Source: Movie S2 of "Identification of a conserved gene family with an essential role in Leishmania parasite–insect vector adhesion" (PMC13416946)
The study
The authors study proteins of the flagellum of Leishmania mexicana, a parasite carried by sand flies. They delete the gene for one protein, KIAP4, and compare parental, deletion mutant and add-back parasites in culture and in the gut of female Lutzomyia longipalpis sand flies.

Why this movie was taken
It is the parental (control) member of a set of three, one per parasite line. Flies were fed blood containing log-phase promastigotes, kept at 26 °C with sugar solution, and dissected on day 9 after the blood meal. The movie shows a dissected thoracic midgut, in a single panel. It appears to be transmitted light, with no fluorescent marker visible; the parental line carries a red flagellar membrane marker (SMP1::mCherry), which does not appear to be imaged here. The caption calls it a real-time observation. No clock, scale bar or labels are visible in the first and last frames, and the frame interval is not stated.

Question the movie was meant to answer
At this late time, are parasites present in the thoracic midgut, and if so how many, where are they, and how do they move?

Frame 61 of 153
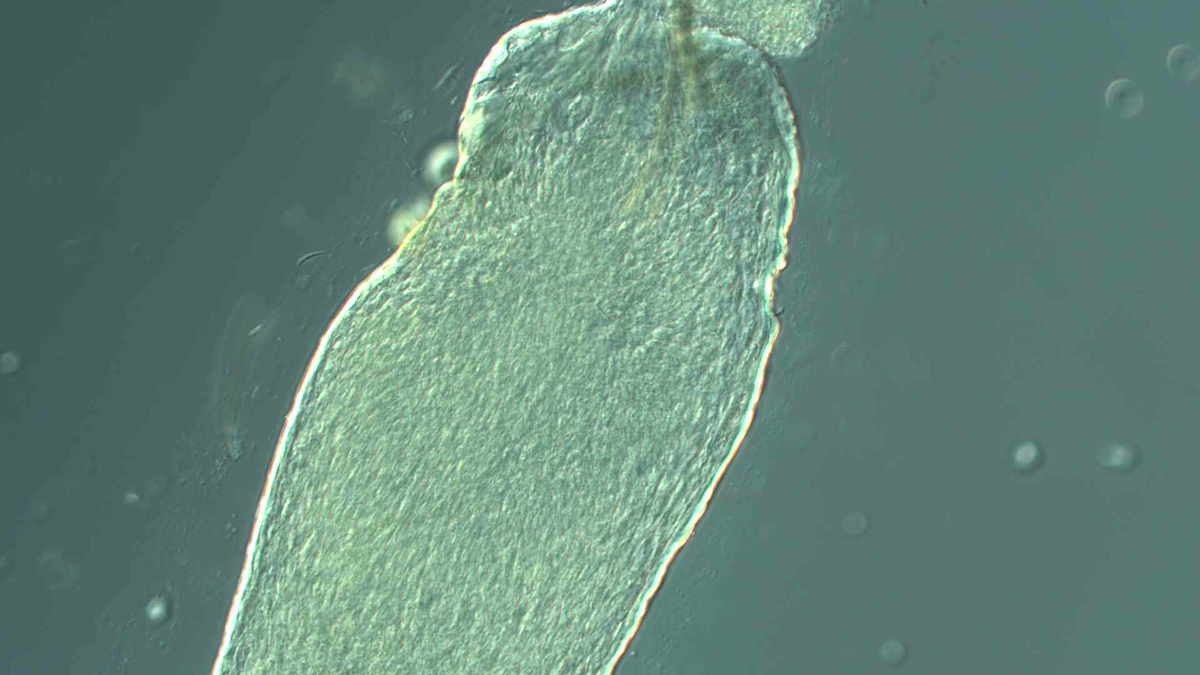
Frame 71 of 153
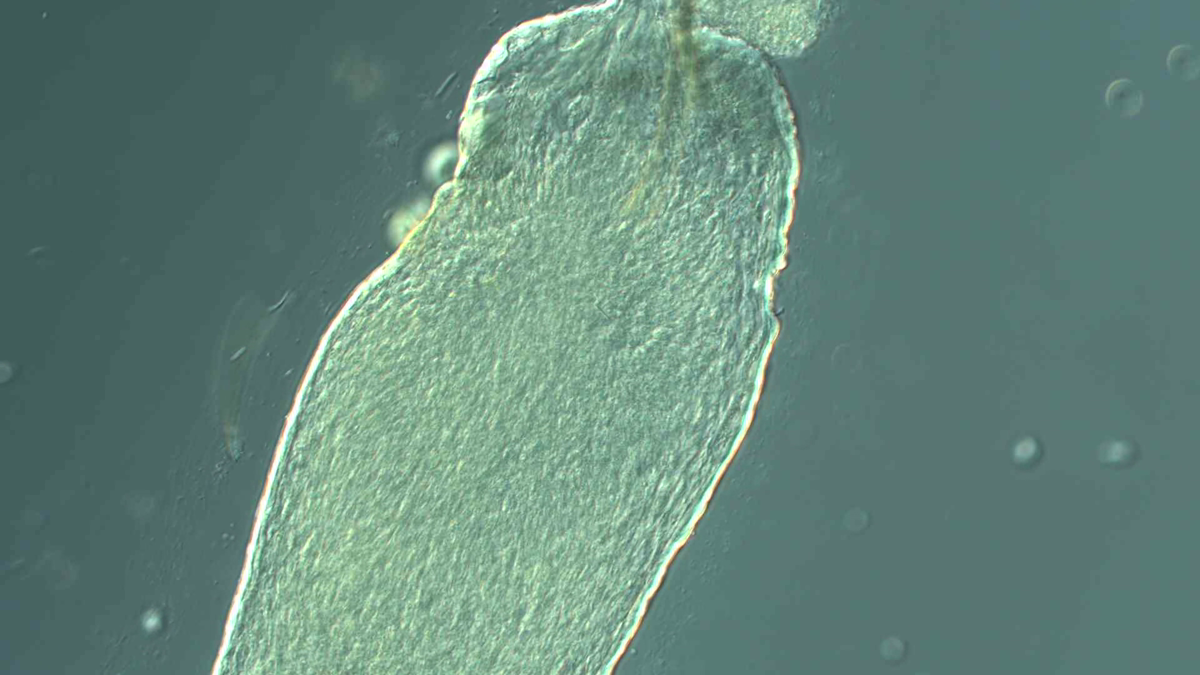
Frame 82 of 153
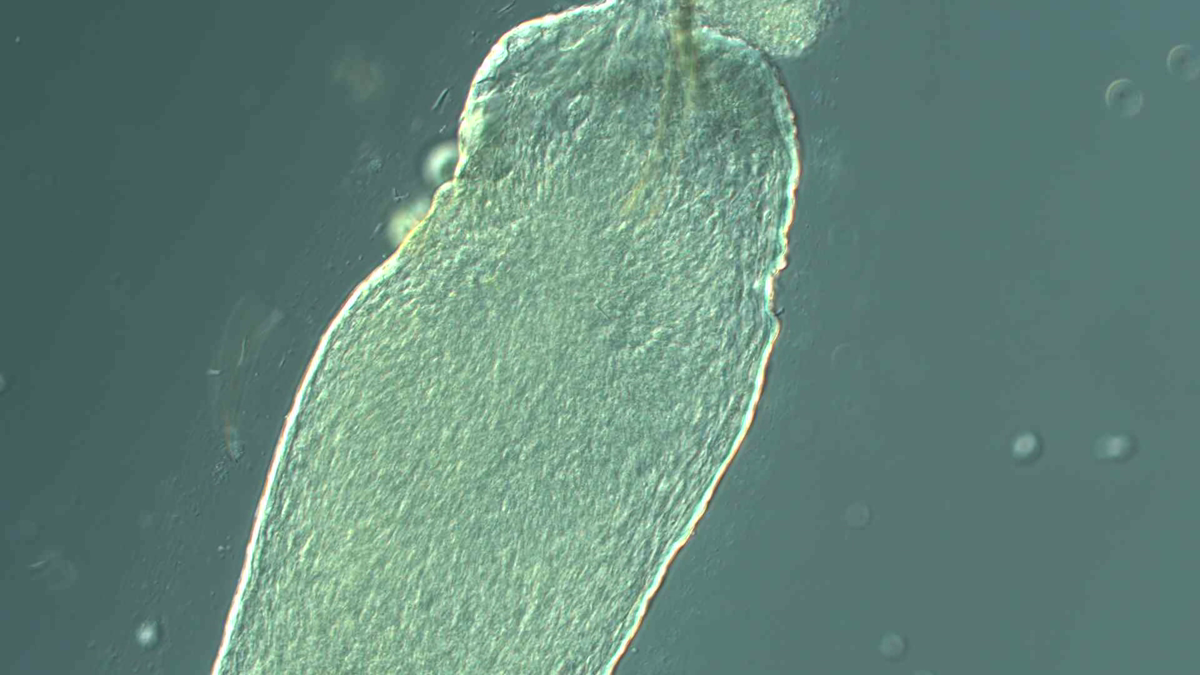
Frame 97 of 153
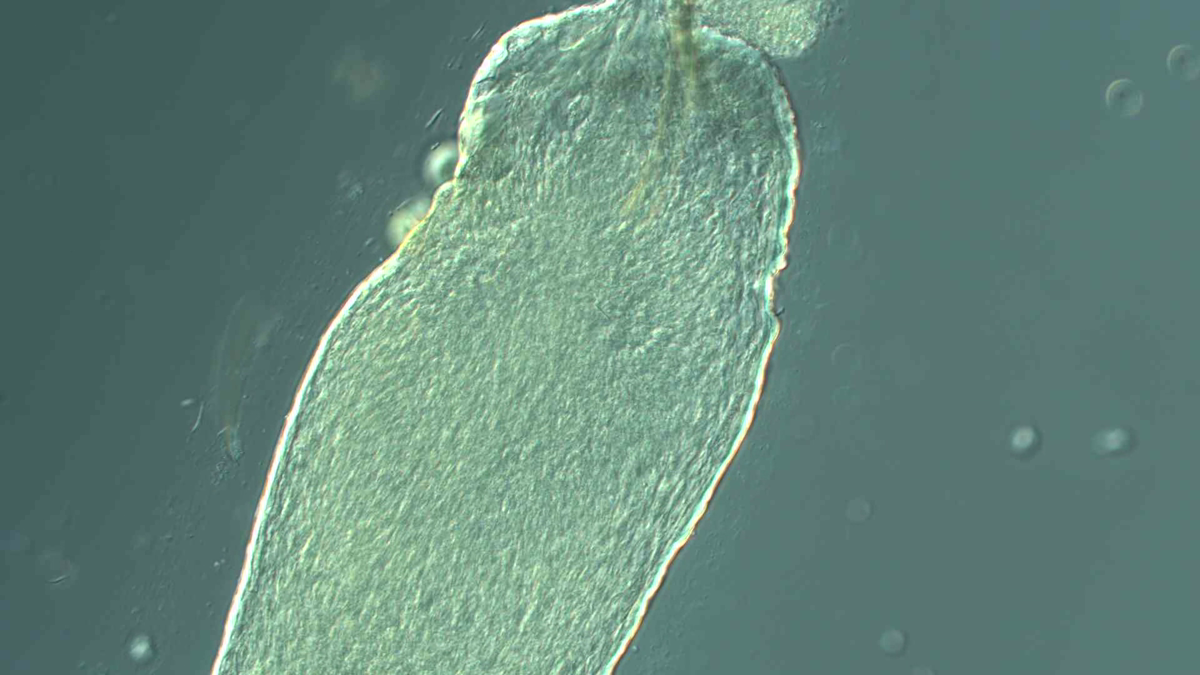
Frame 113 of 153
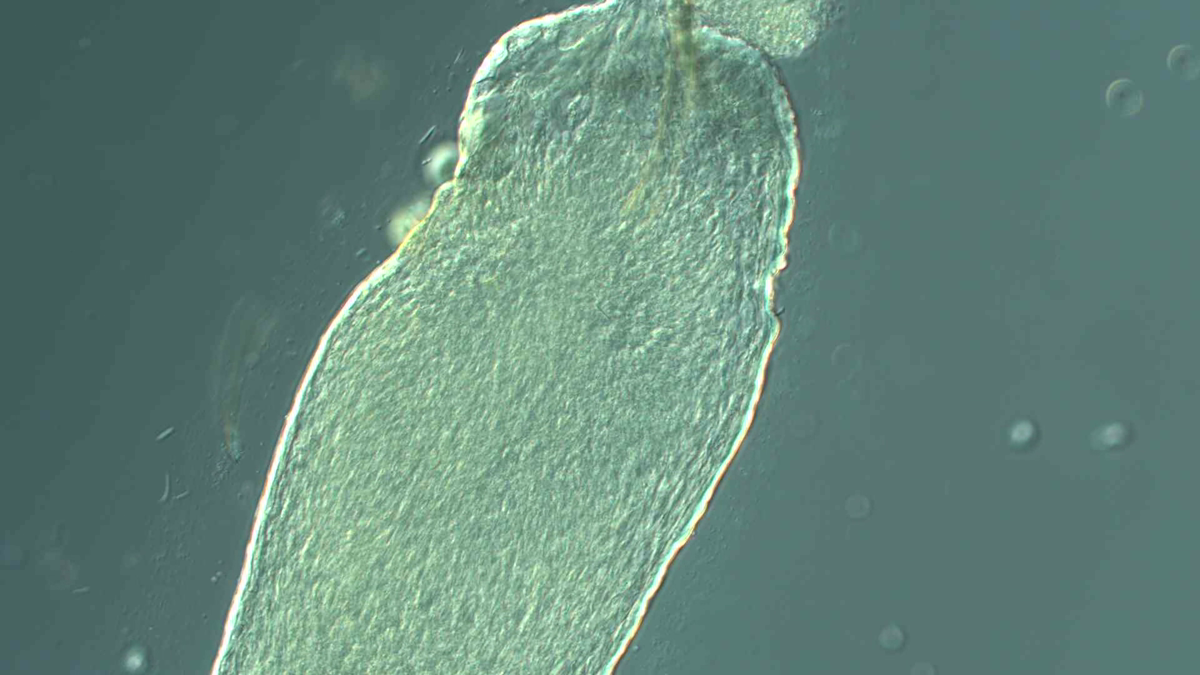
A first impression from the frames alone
The long escaped cell rocks at a nearly regular interval, and its bend reversals may come from a curved body rolling rather than flexing. In the sampled frames this cell is nearest to upright around frames 66, 82, 97-100, 113, 126 and 139. Between these it lies tilted, around frames 61, 71-79, 87-92, 105, 118, 131-135 and 144. The upright phases are therefore about 13-16 frames apart, and its bow changes side or flattens along the way. The notes read the reversals as flexing driven by the flagellum. A fixed curved body rolling about its long axis while it precesses would look the same in projection, with curvature swapping sides and the tilt wobbling. Promastigotes are chiral swimmers, so roll coupled to the beat is plausible. The rocking does not slow while the nearby droplet clearly decelerates, and the last intervals may be shorter. That weakens passive tumbling in shear, although local shear along this cell's path is unmeasured and the sampling is coarse.

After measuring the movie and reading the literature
Escaped Leishmania cell rocks steadily, probably by rolling
One long Leishmania cell that escaped a dissected sand fly gut rocks and reverses its bend about every 14 movie frames for nine cycles, in a pattern that fits a slightly corkscrew-shaped body rolling as it swims, although flat images cannot rule out flexing.

The limits come first. This is one cell in one movie, depth was not measured, and no immobilised parasite is available as a control. Rolling is therefore inferred.

The movement itself is clear. A long, gently bent parasite travels down the outside of the opened gut. It swings upright, bows one way, leans over, straightens, bows the other way and swings up again. I traced it in 140 frames between 9 and 152. Tilt and bend share a period of 14-14.5 frames, stronger than in any of 200 noise series. The movie has lost about one source frame in six; on the corrected clock nine intervals average 17.0 steps, SD 1.3. With no frame rate stated, I give no frequency. The rhythm does not slow while the droplet slows from 1.3 to 0.46 px/step.

Setting the clock from tilt alone, bend lags tilt by 72 degrees and the trailing half lags the leading half by 68-69 degrees. A flat C rolling about its own chord would not tilt. A helix-like body turning about its swimming axis gives this pattern, but so does a bending wave in the image plane. Body length could not separate them, and the brightness test was positive at the trailing end only, with a phase that does not fit simple depth. I put rolling at about 70%, because the ordinary Leishmania beat is much faster, and the cell outpaces most small debris near its path with its blunt end leading, as a flagellum-first nectomonad would. Against this, some other objects move as fast, so faster flow at another depth is possible. Passive turning needs far more shear than in-plane speeds suggest; vertical shear is unknown.

Other cells give mixed support. Of 27 elongated tracks tested for tilt, 4 were periodic: this cell and three short cells with periods of 6.8, 9.8 and 24.5 steps; 23 were not, including the stubby neighbour. One of the short cells rocked while crossing the stream. S3 and S4 offered no suitable cell.

The source paper does not discuss it. Slow rolling of cultured L. mexicana is published, near 0.6 Hz beside a 20 Hz beat, and some cells were seen rotating in 3D; another study found none rotating in six. What remains new is one clear, body-resolved example from a sand fly gut. Three-dimensional imaging of many gut-derived cells, with killed curved cells in the same flow, would decide it.

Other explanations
(1) Bending of the body in the image plane, or flexing with recoil (about 20%). A planar travelling wave projects like a rolling helix, including both lags, so these data cannot exclude it. Against: the ordinary beat is about 20-25 Hz (PMC6737910), far faster than a smooth wave lasting about 17 steps, unless the frame rate is extremely high. Body stiffness was not measured. (2) Passive turning in shear (about 6%). My estimate: an 8:1 body needs shear near 3 per step for a Jeffery period of 17 steps; vorticity spinning needs about 0.7. Speed differences of about 1-5 px/step over tens to hundreds of px suggest in-plane shear well below 0.1 per step. The cell never turns end over end and does not slow with the droplet. Vertical shear is unmeasured and would be the way for this rival to survive. (3) Stroboscopic alias of the fast beat (about 3%): the beat would have to stay near a multiple of the frame rate for nine cycles; the stated 18 ms exposure is for images, not stated for the movie. (4) Tracking or export artefact (about 1%): the five-frame rhythm is real but is not the 14-frame period, and the shapes are plain by eye.

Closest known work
Nearest: PMC8238501 (opened at passages), holographic 3D tracking of cultured L. mexicana procyclics (n=3231) and metacyclics (n=2202); helical paths, peaks near 0.6 Hz (beat-plane rotation / body roll) and near 20 Hz; attributes rotation to drag on small body asymmetries. Same: slow roll separate from the beat, and the proposed cause. Differs: population tracks of cultured forms, not the resolved body of a gut-derived long cell. PMC6737910 (opened at passages): 3D multifocal imaging; a few L. mexicana rotated from near-parallel to near-perpendicular within 4.75 s. Same: promastigote roll; differs: culture, less than nine turns described. PMC5308837 (opened at passages): contrary result, cultured L. mexicana near-axisymmetric and not rotating on the time scale filmed (n=6), in a layer about 10 um deep. PMC7595685 (opened at passages): asymmetric beat that turns the cell; a different movement. PMC6615630 (opened at passages): motility needed in sand flies; no roll in the passages read. Six searches showed no paper on roll of sand-fly-derived nectomonads. Left as new: one clear body-resolved example from a sand fly gut.

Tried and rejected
First tracker lost the cell at frame 88. Whole-frame linking printed nothing, rerun on the left part. Body length as a test of roll against flexing: second-harmonic amplitude 0.7-0.9 px, both models predict the same sign and my estimates (about 0.4 and 0.75 px) are too close. Focus test: trailing end only, leading end negative, phase does not fit simple depth. Stubby neighbour: no significant period (R2 0.32, null 95% 0.47). My first version dismissed tracks 4, 14 and 30 as too short; that was wrong for 4 (about three cycles) and 30 (about seven), though their angle traces are rough and 14 spans under two. S3/S4: no suitable cell. Hertz and handedness: not recoverable.

